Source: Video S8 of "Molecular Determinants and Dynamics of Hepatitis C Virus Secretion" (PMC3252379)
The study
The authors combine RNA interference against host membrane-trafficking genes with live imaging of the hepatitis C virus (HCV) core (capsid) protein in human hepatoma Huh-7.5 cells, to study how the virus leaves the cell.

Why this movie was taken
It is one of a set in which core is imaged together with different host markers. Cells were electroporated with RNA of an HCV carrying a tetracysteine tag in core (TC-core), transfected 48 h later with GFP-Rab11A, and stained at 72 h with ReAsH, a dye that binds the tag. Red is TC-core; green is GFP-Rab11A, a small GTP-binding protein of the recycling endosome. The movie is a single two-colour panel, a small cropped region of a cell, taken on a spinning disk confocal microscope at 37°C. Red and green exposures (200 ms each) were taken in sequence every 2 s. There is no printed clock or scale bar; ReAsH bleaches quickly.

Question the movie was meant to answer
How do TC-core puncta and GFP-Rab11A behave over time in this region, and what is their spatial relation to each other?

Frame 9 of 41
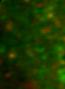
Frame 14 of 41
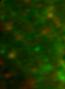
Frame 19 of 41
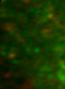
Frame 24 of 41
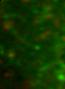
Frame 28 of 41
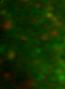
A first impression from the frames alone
The streak left by the run may bridge a core-rich spot and a core-poor Rab11A spot. Seen: in frame 15 a mixed streak joins the core-rich spot to the stopped carrier. In frame 20 a thin mixed line lies farther back along the run path. In frame 24 a faint, slightly curved line appears to reach from near the core-rich spot almost to the core-poor Rab11A spot, which looks paler there and in frame 18, as if it held some core. The notes link the streak to the core-rich spot and the path, but not to this Rab11A spot. Established: recycling endosomes form Rab11A tubules that can be pulled along microtubules. Inference: a transient tubule, or carriers spread along one microtubule, may connect a core-rich compartment with a Rab11A membrane, so core could exchange through a continuous membrane as well as in discrete carriers. The line is close to background, so unresolved puncta in a row remain possible.

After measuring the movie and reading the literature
A brief mixed streak nears a Rab11A spot
In one event in one cell, after a virus-core carrier stops, a faint line of mixed core and Rab11A signal lies along its path for about 24 seconds and points roughly toward a Rab11A-only spot, but nothing here shows that the two are joined, and the spot's apparent core colour is mostly explained by video compression.

What cannot be shown comes first. Membrane continuity, core exchange and a shared microtubule cannot be tested in this compressed two-colour movie, and two measurements went against the bridge: the spot shows no demonstrable core, and the stretch nearest to it is not brighter on average than random segments.

In one cell, a carrier holding hepatitis C core and Rab11A runs away from the endosome cluster and stops. A streak then lies between a core-rich spot and a Rab11A spot lacking core.

The streak itself is real. Its weakest stretch beats random traces in 12 of 12 frames from 15 to 26, and in none of frames 11-14 or 27-33. Averaged, p=0.006; odd and even frames agree, and frames 1-10 show nothing. None of 150 random fixed lines matches it, and it is the best of 47 similarly spaced spot pairs. It is weaker by mean contrast, below 0.05 in only 4 of 12 frames, and frames 34-35 are weakly positive again. It was also picked by eye.

Reach to the Rab11A spot is unproven. Over the last 10 px, mean contrast is significant in 0 of 12 frames and the weakest point is below 0.05 in 3 of 12. Direction ranks among the best three of 24 in 11 of 12 frames, but the ridge spreads over at least 20 degrees. Equally strong spot-to-spot links arise once in each of two other time windows and once in S10, which has no Rab11A label.

The spot's pale colour in frames 18 and 24 is matched by blue, where there is no dye; what remains of red is about one standard deviation. Compression is the likeliest reason.

A simpler story fits: a compact carrier arrives, its signal spreads along the path, it is compact again by frame 27 and later moves toward the spot's former position. I favour an elongated carrier, or several, on one track. That the track is a microtubule is inferred from other cells. A tube and vesicles closer than 4-5 px look the same here.

There is no clear repeat in four movies. In S14, the gap signal rises in 2 frames only, as a passing vesicle would give.

The paper plots this region as co-transport (Figures 9B, S7); the passages read mention no streak. Rab11A tubules and kiss-and-run contacts are known. What is left as new is one compatible streak in an HCV-expressing cell, with contact unproven.

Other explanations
Continuous Rab11A tubule joining both spots, with core exchange (~10%): for, unbroken ridge in frames 24-25, best of 47 spot pairs; against, distal mean contrast significant in 0 of 12 frames, broad pointing, no demonstrable core in the spot, equally strong pairs in other windows and in S10. Continuity untestable.
Chance alignment of other texture or carriers with the spot (~25%, for the distal link): for, the same statistics and pairs scoring 4.1 and 4.5 elsewhere in time; against, 0 of 150 random fixed lines match and direction rank is 1-3 in 11 of 12 frames.
Compression or display artefact for the whole line (<5%): against, no frozen blocks, odd and even frames agree. For the spot's paleness it is the favoured explanation.
Motion blur (<5%): 200 ms exposures at the reported mean 0.13 um/s give about 0.03 um; the line is several um and lasts 12 frames (inference).

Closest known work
Nearest: PMC9359993 (FERARI; passages opened): Rab11 vesicles kiss-and-run on tubular sorting endosomes, with cargo flow, and Rab11 tubules pinch off in mammalian cells. Same kind of event; no virus. Left as new: only that one core-bearing streak in an HCV cell looks compatible with this.
PMC3252379 (source; passages and figures opened): same movie; co-transport, no link between spots.
PMC9081326 (KIF13A review; passages opened): long Rab11A- and transferrin-positive tubules driven by a microtubule motor; no virus.
PMC9262236 (RSV; passages opened): RNPs move with Rab11 vesicles; fast particles look stretched, but during motion, not after a stop.
PMC3197604 (HCV core imaging; passages opened): core puncta on microtubules; no Rab11 link in passages read.
PMC4984645 (passages opened): Rab11 did not influence HCV (JFH-1) secretion, so its role is contested.
PMC10411793 (passages opened): ApoE/HCV late-endosomal egress; differs.
PMC3120830 (passages opened): influenza vRNPs on recycling endosomes; no bridge in passages read.
PMC4021352 (abstract only): opposing motors shape ER-to-Golgi carriers; a lead.

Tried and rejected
Red at the Rab11A spot as core content: not supported, dye-free blue rises nearly as much. Frozen blocks: none. Permanent fibre: no ridge in the averages of 1-10 or 27-36, though frames 34-35 are weakly positive. Bead counting: inconclusive at this resolution. Carrier length: too noisy. S14 as a repeat: weakened, raised gap signal in 2 rather than 4 frames. Link specific to Rab11A: not supported, S10 has an equally strong pair. Exact frame match to Figure 9B: not achieved.

